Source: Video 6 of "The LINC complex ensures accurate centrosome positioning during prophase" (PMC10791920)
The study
The authors film cultured human cells entering mitosis, track centrosomes, nucleus and cell outline in 3D, and test whether external or nuclear cues, including the LINC complex (SUN proteins and nesprins, linking nucleus and cytoskeleton), affect where centrosomes lie.

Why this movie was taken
It is the control for cells expressing DN-KASH, a dominant-negative that prevents nesprins from binding SUN proteins. This untransformed RPE-1 cell expresses ΔPPPL-KASH-mCherry (cyan), the same construct lacking its last four amino acids so that it cannot bind SUN1 or SUN2. Tubulin-GFP (grey) marks microtubules; SiR-DNA (magenta) marks DNA. The cell sits on fibronectin without a micropattern. The main panel is a top projection; strips at the right and bottom are lateral projections. Frames are 20 s apart; the clock is min:sec, with zero at nuclear envelope permeabilization, and runs from -17:20 to 07:00. Scale bar 10 µm.

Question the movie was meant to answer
In a cell expressing the control construct, how do the centrosomes move and where do they lie relative to the nucleus as the cell enters mitosis?

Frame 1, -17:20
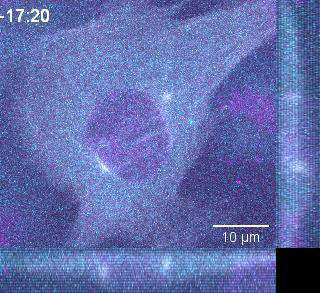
This RPE-1 cell is in prophase or nearing it, about 17 minutes before its nuclear envelope becomes permeable. Its duplicated centrosomes nucleate the microtubules that will build the spindle. In prophase, kinesin-5 is known to push the two asters apart, while dynein, anchored at nuclear pores and at the cortex, pulls on their microtubules and holds centrosomes close to the nucleus. LINC complexes add another link: nesprins bind SUN proteins across the envelope and couple the nucleus to the cytoskeleton. The control KASH fragment cannot bind SUN, so endogenous LINC should remain intact, and this cell should show how centrosomes travel with that connection working.

The centrosomes have already separated. Tubulin-GFP marks two foci on nearly opposite flanks of the nucleus, roughly 16–17 µm apart in the top view. One is a compact aster at the nuclear edge; the other is drawn out along the envelope, probably because its microtubules run along the nuclear surface. The nucleus still excludes tubulin, so its envelope remains a barrier, and its DNA shows no clear condensed threads at this signal level. A faint tubulin line crossing the nucleus may be microtubules lying over it or in an envelope fold. The cell is still spread, with little sign of mitotic rounding.

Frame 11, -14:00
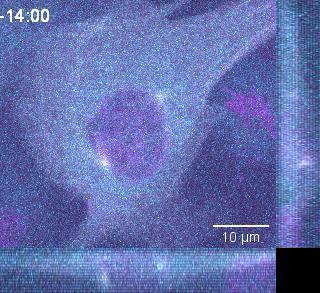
The two centrosomes stay on opposite flanks of the nucleus but are not fixed there: they make small movements along its surface. The compact aster has closed in on the nuclear edge, and the top-view spacing falls from about 17 to just under 16 µm. Meanwhile the opposite centrosome shifts by roughly 1 µm toward the dorsal side of the cell, away from the substrate, so the axis between them begins to tilt. That tilt is too slight to explain more than a small part of the shortening, so the centrosomes have also come about 1 µm closer in 3D. Dynein at the nuclear envelope could be reeling in the microtubules, with cortical pulling adding the tilt; this movie cannot separate these from a LINC contribution.

Tubulin that was drawn out along the envelope is now gathered into a tighter focus, and the lines crossing the nucleus have faded. Both fit interphase-like arrays giving way to shorter, more dynamic prophase microtubules, although the lines may simply have shifted. The nucleus still excludes tubulin and shows no clear chromosome threads. The cell's narrow tail retracts slightly, perhaps an early hint of rounding.

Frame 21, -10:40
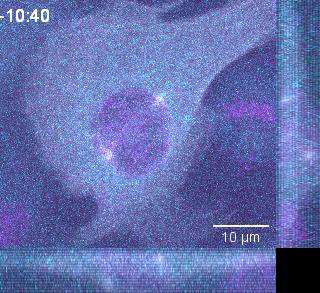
The centrosomes are now moving over the nuclear surface toward its opposite faces: one shifts about 1 µm toward the substrate, while the other shifts about 1 µm toward the dorsal side of the cell. Their top-view spacing falls gradually from about 15.5 to 13.5 µm, while their height difference roughly doubles to about 4 µm. Tilting explains only part of the shortening, so the poles also come slightly closer in 3D. Both Tubulin-GFP foci now overlap the nuclear rim in the top view, which fits dynein on the envelope drawing them along it. In other work, prophase centrosomes often approach the shortest nuclear axis; in a flattened nucleus, a tilt like this would lead that way, but this cell has not yet shown it.

The cell has begun to retract: its margins draw in on both sides of the nucleus, as expected when adhesions weaken and cortical tension rises. The nucleus narrows by about 1 µm, perhaps because it is being released from its flattened interphase shape. Its SiR-DNA signal shows no clear threads. Tubulin remains largely excluded from the nucleus, so the barrier holds.

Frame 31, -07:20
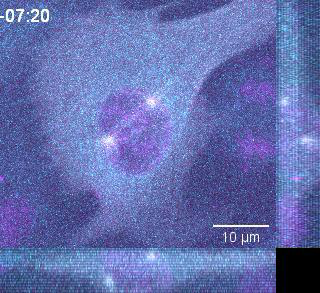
The centrosomes are now truly drawing closer together, consistent with a move toward a shorter nuclear axis. Their top-view spacing falls steadily from about 13.5 to 10 µm while their height difference stays near 4 µm, so tilt alone does not explain it. The substrate-side centrosome now lies beneath the nucleus near its edge, and the dorsal one sits in a notch at the rim. Dynein on the envelope probably draws them along. In U2OS cells, LINC-linked perinuclear actin also pushes separated centrosomes back toward the nuclear centre (PMC7262599), and this movie does not label actin.

Both Tubulin-GFP foci brighten, which fits centrosome maturation, when recruited γ-tubulin complexes raise nucleation. From about -10:20 a new tubulin line joins the two centrosomes across the nucleus, away from where the earlier lines lay, and it persists. It probably marks microtubules running in an envelope groove that opens between the two asters, perhaps deepened by motor pulling. The rest of the nucleus still excludes tubulin, and the cell margins keep retracting.

The neighbouring cell enters anaphase soon after -09:20: its metaphase plate splits and its chromosome sets separate to about 10 µm.

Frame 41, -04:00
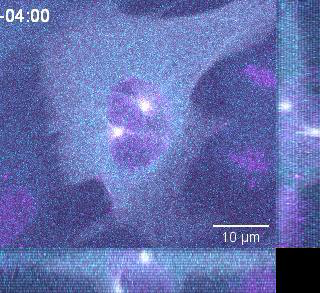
The centrosomes are closing further onto opposite faces of the nucleus, one toward the substrate and one dorsal, so their axis turns more upright. Their top-view spacing falls steadily from about 10 to 7 µm while their height difference grows from about 4 to 5 µm; the dorsal centrosome moves farther from the substrate as the other holds its height. Both now overlap the nucleus in the top view, strengthening the case for a move toward its short axis, although the dorsal one remains near the rim.

The nucleus itself changes shape, narrowing from about 12 to 9 µm with little change in length, so its moving rim may account for part of the dorsal centrosome's displacement. Between the DNA lobes, a tubulin streak extends inward from that centrosome, as expected if microtubule motors are pulling the envelope into a cleft. Elsewhere, tubulin is still excluded, so I see no permeabilization. Both asters brighten further, supporting continued maturation, and the cell keeps shrinking in outline as its margins retract.

In the neighbouring cell, the chromosome sets separate to about 15 µm and its edge indents between them, probably a cleavage furrow.

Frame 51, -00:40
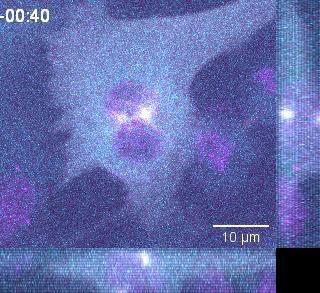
The centrosomes now face each other across the narrowest part of the nucleus, one beneath it on the substrate side and one on its dorsal side, less than a minute before permeabilization. Their top-view spacing falls quickly from about 7 to 5 µm in the first 100 s, then slows to about 4.5 µm. Their height difference grows to at least 6 µm and now exceeds their spacing in the top view, so the axis is more upright than flat. This strengthens the case for alignment with a short nuclear axis. The dorsal focus reaches the edge of the imaged volume as the cell grows taller, so its dimming need not mean lost microtubule nucleation.

The nucleus deforms with them: its waist deepens into a tubulin-filled cleft between two rounded DNA lobes. Dynein on the envelope probably pulls both asters into this groove, although the groove itself could also guide them. The lobe that is clear of the asters still excludes tubulin, so the barrier holds. The cell margins keep retracting.

In the neighbouring cell, the nearer chromosome set swings toward this cell and broadens, perhaps as its chromatin decondenses and a nucleus re-forms.

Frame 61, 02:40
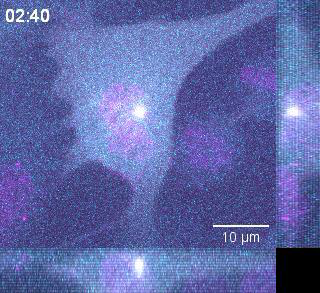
The nuclear envelope has lost its barrier function, so the cell has entered prometaphase. The DNA lobes are still tubulin-poor when the clock reaches zero, but over the next two minutes Tubulin-GFP fills them until they match the cytoplasm, because soluble tubulin can now diffuse in. The cleft loses its sharp outline, and SiR-DNA becomes one more compact mass, as expected once the envelope no longer holds the lobes apart and microtubules can reach chromosomes.

The substrate-side aster brightens and moves about 1 µm away from the substrate, toward the DNA, probably as nucleation rises and spindle microtubules grow. A tubulin streak runs from it along the cleft at about 01:40–02:00, then fades. The dorsal focus is faintly visible until about 01:20 and then disappears, probably by leaving the imaged volume as the cell grows taller, so pole spacing and final axis can no longer be measured.

Both side margins retract and the cell's tail thins, supporting rounding. The neighbour's nearer chromosome set spreads and dims, strengthening the case for chromatin decondensation.

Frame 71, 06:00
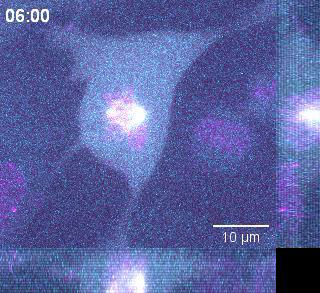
The cell is assembling its spindle among the chromosomes. From about 03:20, Tubulin-GFP spreads from the single aster into the DNA, and by 06:00 it fills a region about 7 µm wide, with the original focus on one side and a broader bright patch on the other. Growing centrosomal microtubules and nucleation around chromatin could both contribute. The second patch could be the missing pole re-entering view or a bundle of spindle microtubules, so I would not assign a spindle axis.

The aster moves roughly 3 µm away from the substrate while part of the chromosome mass stays on its substrate side. A neighbouring interphase nucleus does not move with it, so focus drift is unlikely. The substrate-side pole is therefore probably rising as the spindle tilts away from its upright prophase axis, although lifting of the whole spindle as the cell rounds could contribute. The SiR-DNA mass becomes smaller and clumpier, as chromosomes condense and gather around the microtubules; one lobe still projects.

Rounding continues: the side margins draw in and the cell's tail thins to a narrow strand. The neighbour's nearer chromosome set now forms a smooth oval, fitting a re-formed nucleus.

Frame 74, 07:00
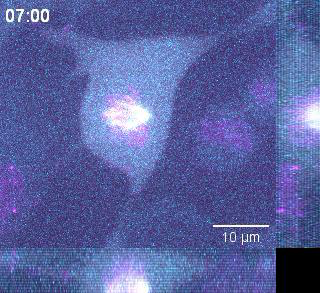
The spindle is lengthening and becoming more ordered as this cell continues through prometaphase. The Tubulin-GFP structure extends steadily from about 7 to 8.5 µm in the top view, tapering at the original aster and staying broader at the other end. Kinesin-5 sliding antiparallel microtubules and continued polymerization could both contribute. Rotation of the spindle toward the plane of the substrate would also lengthen the projection, and this shape strengthens the case for tilting away from the upright prophase axis. The second pole is still not a distinct focus, and bright tubulin reaches the dorsal edge of the imaged volume, so true length and tilt remain uncertain.

SiR-DNA flanks the microtubules and the projecting lobe draws slightly inward, probably as chromosomes are gathered; no metaphase plate is visible. The thin side and tail extensions fade while one wide region of the cell stays spread, so rounding is incomplete.

Overall, with the control construct, the centrosomes moved to the substrate-facing and dorsal sides of the nucleus's narrow waist before permeabilization, and the spindle axis apparently reoriented afterward. This cell alone cannot show that LINC was responsible.

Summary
As this RPE-1 cell enters mitosis, its centrosomes mature into stronger microtubule asters. In other work, kinesin-5 separates them, while dynein on the envelope and cortex pulls on their microtubules. At -17:20 the two Tubulin-GFP foci are already separated, on opposite flanks of a nucleus that excludes tubulin. From about -14:00 to -00:40 they move over its surface to opposite faces, one toward the substrate and one dorsal. Their top-view spacing falls from about 16 to 4.5 µm, partly because their axis tilts, as their height difference grows from about 2 to at least 6 µm, and partly because they come closer in 3D. Both brighten, a tubulin line forms between them from about -10:20, and a tubulin-filled cleft later divides the nucleus into two DNA lobes. After time zero, tubulin enters the DNA region and reaches the cytoplasmic level within about two and a half minutes, showing loss of the nuclear barrier. The dorsal focus is no longer visible by 02:40. By 06:00–07:00 a tubulin-rich spindle about 7, then 8.5 µm long lies among condensing chromosomes, with no metaphase plate. The cell margins retract throughout, but rounding is incomplete.

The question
The movie answers this clearly for movement and partly for final position. With the control construct, the separated centrosomes move from opposite flanks (-17:20), through a tilting axis (-10:40), to the substrate-facing and dorsal sides of the nuclear waist (-04:00 to -00:40). This supports alignment with a short nuclear axis before permeabilization. The companion untreated RPE-1 movie shows the same path: its foci close from about 21 to 3 µm in the top view while moving to opposite faces. Here the dorsal focus reaches the edge of the imaged volume, so the exact 3D angle is uncertain, and its later position (02:40 onward) cannot be followed. Endogenous LINC should be intact here, but one control cell cannot show that LINC is required. The single DN-KASH cell filmed the same way also has one centrosome nearer the substrate and one dorsal before permeabilization, so it gives no obvious sign of a requirement; many cells are needed.

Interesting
1. The nucleus folds into a cleft between the centrosomes (-07:20 to -00:40). Microtubule motors may pull the envelope inward, or an existing groove may guide the asters. The cleft is clear; its cause is uncertain. Image a lamin and envelope marker while depleting the dynein adaptor BICD2 or the separate Nup133–CENP-F recruitment route, the two known ways dynein reaches the envelope (PMC6400558), or depolymerizing microtubules.

2. The spindle axis seems to leave its upright prophase orientation within 7 minutes of permeabilization, as the substrate-side aster rises by roughly 3 µm past chromosomes that stay nearer the substrate and the spindle lengthens in projection. Losing nuclear anchorage might free the poles to follow cortical or shape cues, though rounding may also lift the spindle. I am moderately sure, because one pole is lost. Use deeper stacks and a centrin marker, with LGN or NuMA depletion.

3. The cell is still spread over a wide region at 07:00 while its other margins have retracted. Persistent adhesions could bias cortical pulling and spindle orientation. Incomplete rounding is clear; any influence is a guess. Image integrin β1, cut the remaining attachment by laser and follow the spindle axis.

